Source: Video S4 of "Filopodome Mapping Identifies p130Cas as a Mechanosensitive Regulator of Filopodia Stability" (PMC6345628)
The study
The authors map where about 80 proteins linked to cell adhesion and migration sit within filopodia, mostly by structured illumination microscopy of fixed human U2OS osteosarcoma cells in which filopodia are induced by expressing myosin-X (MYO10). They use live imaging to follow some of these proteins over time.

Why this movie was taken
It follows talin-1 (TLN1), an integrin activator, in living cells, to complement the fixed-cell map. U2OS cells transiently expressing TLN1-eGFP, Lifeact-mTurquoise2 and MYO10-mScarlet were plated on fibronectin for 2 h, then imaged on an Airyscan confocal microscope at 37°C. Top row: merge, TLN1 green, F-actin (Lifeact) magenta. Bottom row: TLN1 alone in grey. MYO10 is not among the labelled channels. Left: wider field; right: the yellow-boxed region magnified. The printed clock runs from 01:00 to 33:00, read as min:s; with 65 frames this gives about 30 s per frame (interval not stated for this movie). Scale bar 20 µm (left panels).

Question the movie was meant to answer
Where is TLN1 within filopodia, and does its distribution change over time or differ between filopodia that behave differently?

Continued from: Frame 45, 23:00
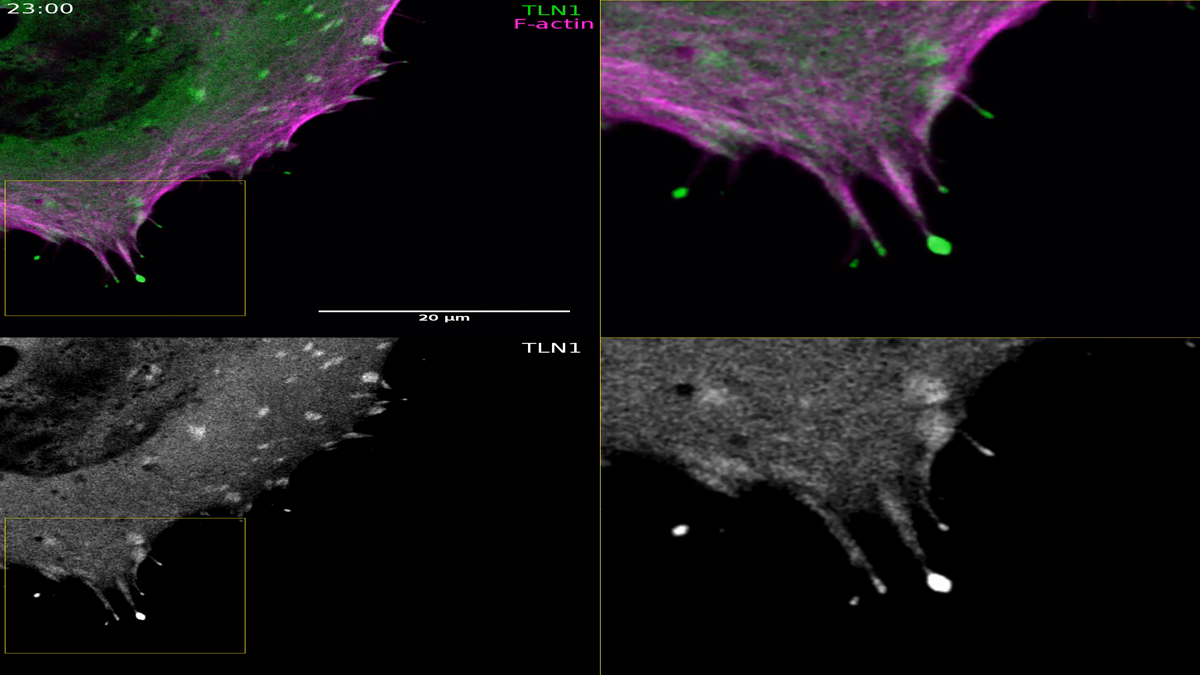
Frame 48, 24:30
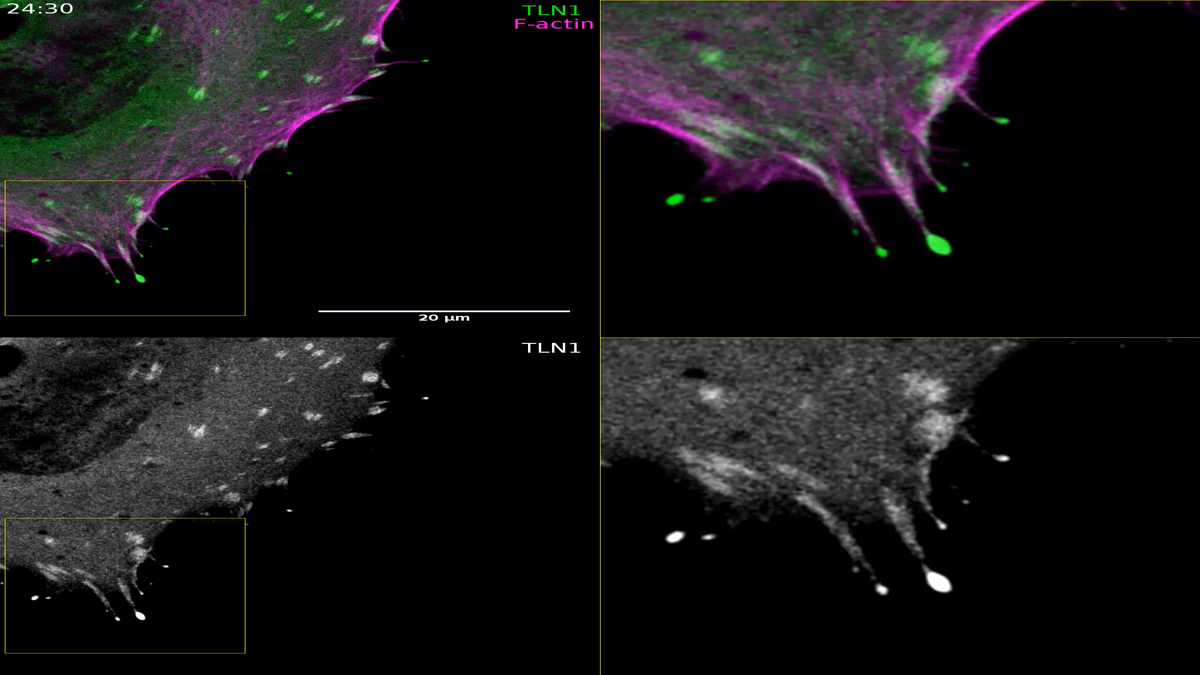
The cell is spreading again between its filopodia. An actin-rich veil starts between the left-flank filopodia and the point by 24:00 and widens by 24:30, while a narrower web fills the gap between the two prongs. TLN1 streaks behind the left edge sharpen from 23:30, but adhesions elsewhere in the cell sharpen at the same time, as in a focus rhythm that has recurred about every 3.8 min, so this is no evidence that adhesions are strengthening. The veil itself carries little talin.

Beside the held filopodium, a faint actin shaft gains a clear TLN1 tip at 23:30, which slides toward the held tip by 24:30 as the veil covers its base. The held tip moves back outward by only about a quarter of a micrometre, keeping the contrast in grip.

The prong's side filopodium folds in and shrinks to a small talin spot as the prong's own tip talin brightens, perhaps partly by absorbing it. The bulb stays put. The right-flank filopodium re-extends about half a micrometre and its talin recompacts at the tip, so spreading along the shaft was reversible.

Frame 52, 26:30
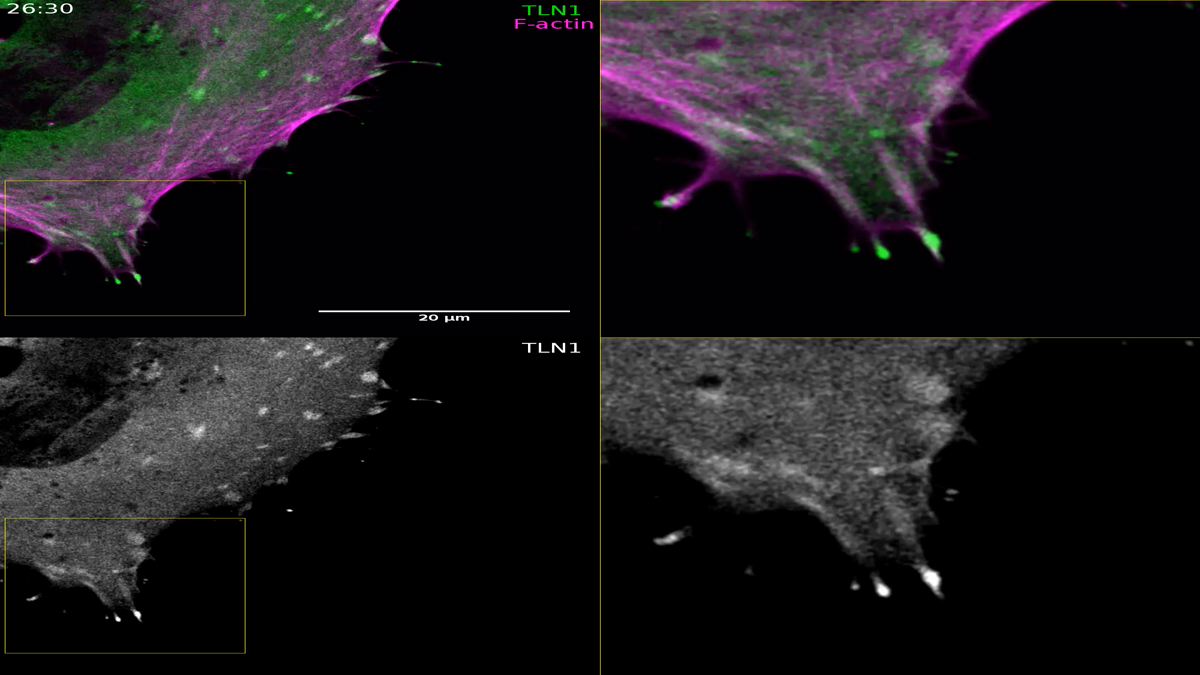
The held left-flank filopodium is remodelled, about 20 minutes after its tip settled, and its talin is no longer confined to a compact tip. Its neighbour's talin merges with or joins it by 25:00, when faint actin already projects beyond the spot. By 25:30 the filopodium bends sharply at that site, where weak talin remains, and most tip talin lies roughly a micrometre further along. TLN1 lines the curved shaft at 26:00, then gathers with actin into a clump by 26:30, within about 0.2 µm of where the spot sat at 24:30. The outer part has crumpled back, as in earlier collapses, but the old site served as a hinge, so loss of all grip there is not shown. Withdrawal of the local veil may have pulled on it.

The right-flank filopodium loses its tip talin by 25:30, curls by 26:00 and is reduced to short spikes by 26:30, so its recompaction did not bring stability.

Between the prongs, the actin web keeps advancing nearly to their tips. The bulb narrows at 26:30 and an actin-containing spike extends beyond it, suggesting polymerisation has resumed there. Talin streaks blur across the whole cell, again a focus change.

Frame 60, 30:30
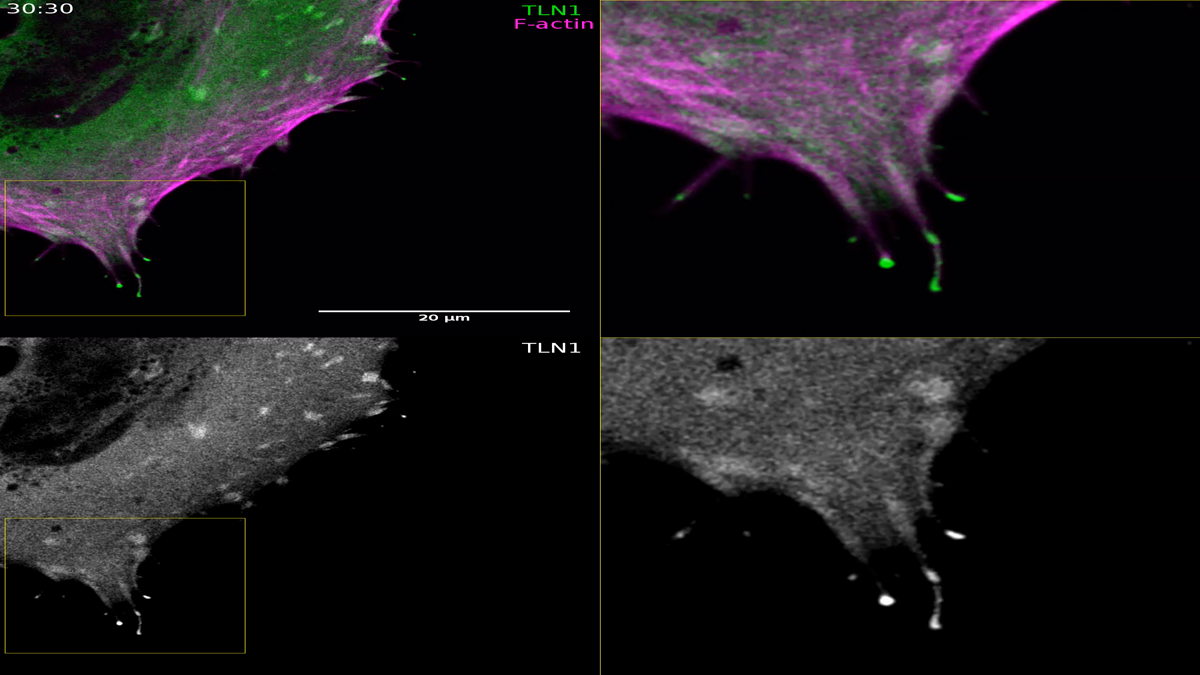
The point's stored talin is being remobilised into new filopodia, so the bulb was not a fixed adhesion. It stretches into a talin-lined rod by 27:00, then folds across to the other prong by 28:00. This talin bridge is gone by 29:00, when a thin, weakly labelled filopodium occupies its prong. By 30:30 TLN1 marks that filopodium's base, shaft and tip again. Its talin may be recycled from the bulb or newly recruited.

The other prong sends out a kinked filopodium almost 3 µm long at 28:30, then swings back to a short, talin-tipped form by 30:00. The actin web between the prongs withdraws too.

On the left flank, the hinge site keeps a talin cluster from 27:00 while a talin-tipped actin shaft extends about 2.7 µm past it by 27:30, bends there, then retracts to it by 29:30. Filopodium growth thus continues beyond a talin site that stays within about 0.4 µm of its 26:30 position. The kink suggests a shaft attachment resisting sideways pull, with the extension beyond it ungripped.

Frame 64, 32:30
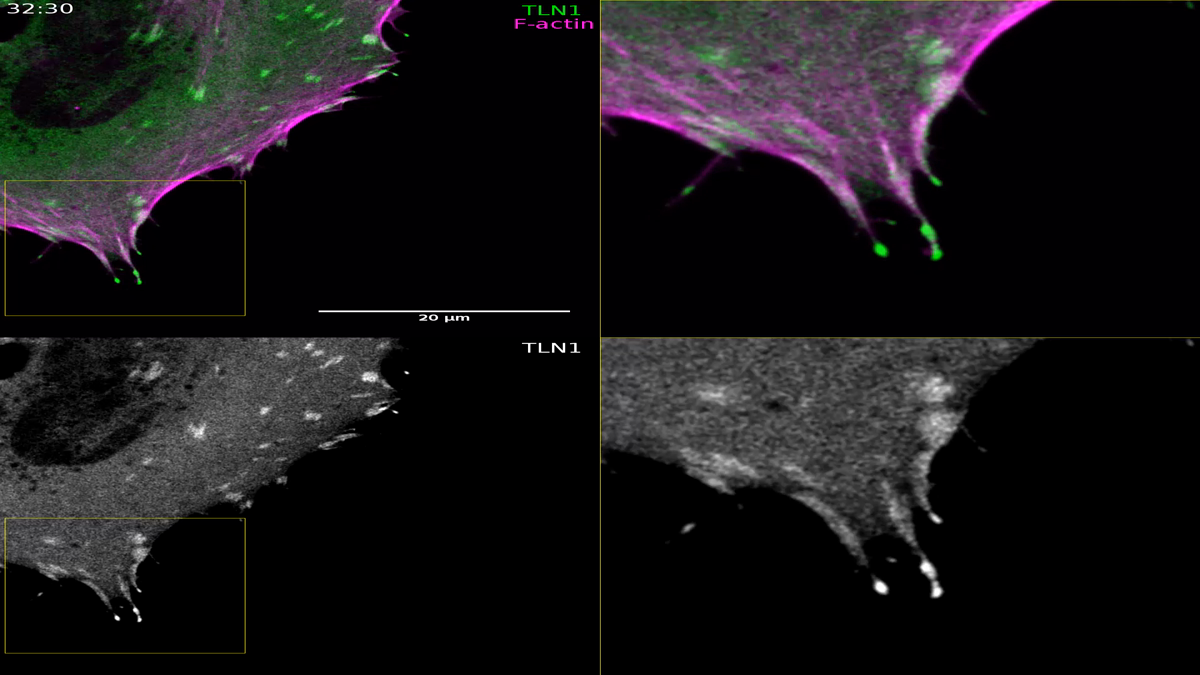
The cell's point is reeling in its filopodia onto prongs, while the left-flank filopodium keeps a talin site along its shaft. The right prong's talin-lined filopodium swings across to the other prong's tip at 31:00, buckles into an S at 31:30 and shortens to a two-lobed talin rod about 1.3 µm long by 32:30. A short actin strand sticks out sideways at 32:00; bundle and talin may separate as it crumples, or the shaft may simply have moved between the two channels' exposures. The other prong's tip pulls inward by about 0.5 µm and the right-flank tip by about 0.8 µm, then both stop from 31:30 with talin compact, perhaps because they re-engaged or reached their braced bases.

On the left flank, the talin cluster creeps about 0.3 µm toward the cell. Actin reaches about 1.6 µm past it at 31:00 and shortens to about 0.8 µm by 32:30, so the shaft attachment yields slowly while the end beyond it turns over faster. Its small neighbour fades almost completely.

TLN1 streaks sharpen by 32:30, but they do so cell-wide with the recurring focus rhythm, so this does not show adhesions strengthening.

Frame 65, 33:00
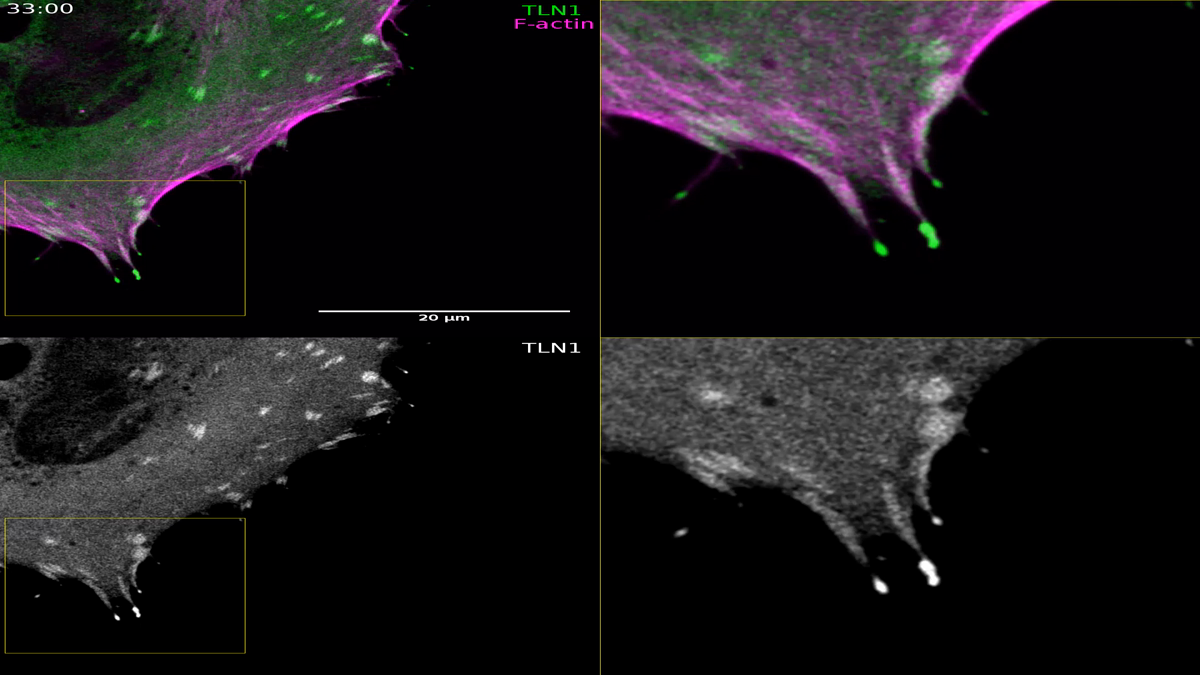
The cell's point is finishing its retraction: the right prong's crumpled filopodium packs down from the outside in. The inner talin lobe stays on the prong while the outer end moves inward by roughly 0.4 µm, leaving a stubby, talin-dense rod just under a micrometre long with only weak Lifeact signal, much like the earlier bulb. The neighbouring prong's tip stays still as its talin-tipped side spike nearly vanishes, and the right-flank tip also holds.

On the left flank, the talin cluster moves about a quarter of a micrometre outward while the actin beyond it shortens or dims, so talin again sits close to the tip. The site therefore shifts both ways rather than staying fixed; the cluster may have slipped, or talin may have been added on its outer side.

Across the movie, TLN1 marks many filopodial tips, but it also lines shafts, especially during bending and retraction. Tip talin appears on held, sweeping and collapsing filopodia alike, so it does not by itself predict grip or lifetime.

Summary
Filopodia are actin bundles that probe fibronectin. Talin can link integrins to this actin, so tip talin could let a filopodium grip, while myosin-driven pulling, actin turnover and veil movement load or dismantle it.

At 01:00 TLN1 marked most filopodial tips in the magnified region, some shafts and the focal adhesions behind them. An actin-rich veil swelled until about 04:30, engulfing shafts, then gave back roughly two-thirds of its gain by 07:00, leaving tensed-looking arcs. One left-flank filopodium then kept a talin tip within about 0.1 µm from 07:30 to 10:30. At 11:30–12:00 most of this talin moved about 0.6 µm back along the shaft while a small spot stayed at the old tip until 14:30. The main cluster crept inward, to about 1.4 µm from its first site at 22:00, and partly returned. At 25:30 the filopodium bent there; its extension crumpled back by 26:30, and talin stayed near that site to the end.

The cell's point instead built and collapsed filopodia repeatedly. Collapse packed talin into a dense mass by 19:00 and a bulb by 20:30, which was remobilised from 26:30. By 33:00 talin-dense ends again capped short prongs. Talin streaks at the prong bases lasted longer than individual filopodia, probably bracing them.

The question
The movie answers this partly. The location is clear: TLN1 concentrates at most filopodial tips (01:00, 09:00), but also forms shaft streaks or clusters, and some filopodia carry little. The distribution clearly changes: tip talin appears, fades, moves rearward (12:00), spreads along shafts (26:00) and packs into masses during retraction (19:00).

The link to behaviour is weaker. The left-flank filopodium was longest held and kept a compact talin cluster, but for part of this time the cluster was not at its end (12:00–16:30). Bending and collapsing filopodia often had talin along the shaft. However, sweeping and collapsing filopodia also had bright tips, and at 15:00 one extended with little talin. Tip talin alone therefore did not predict stability. In fixed U2OS cells of this kind, lowering talin reduces active β1-integrin at filopodial tips (PMC8456781), so talin may be needed for grip without being enough for it. This is one cell, with no integrin-activity reporter or MYO10 channel.

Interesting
1. Collapsing filopodia leave dense talin bulbs with weak actin signal (20:30–23:00, and similarly at 33:00). In the first bulb the actin signal fell by almost half while talin stayed bright, then actin and talin extended from it. Talin may outlast the bundle, bound to membrane or integrins, and be reused. The accumulation is clear, the reuse a guess. Photoconvertible talin with membrane and integrin markers would test it.

2. The left-flank talin cluster moves rearward from the tip, creeps and stops, and later actin extends past it while it shifts far less (27:00–32:30). A tip adhesion may convert to a shaft adhesion and slip under load. I am confident of the motion, less of the mechanism. In other cells, filopodia with myosin IIA at their bases live longer (PMC6689027) and shaft adhesions mature during local veil advance and retreat (PMC4167701). Traction or talin-tension imaging with MYO10 labelled, and myosin II inhibition, would test it.

3. Focal adhesions blur and sharpen cell-wide about every 3.8 min, most simply a focus rhythm, yet tip talin stays sharp when they blur (19:00, 26:30). Some talin-rich tips may sit above the fibronectin, so talin could accumulate without matrix contact. Confidence is low, because sheer tip brightness could explain it. Z-stacks with interference reflection or TIRF, plus active-integrin staining, would test it.

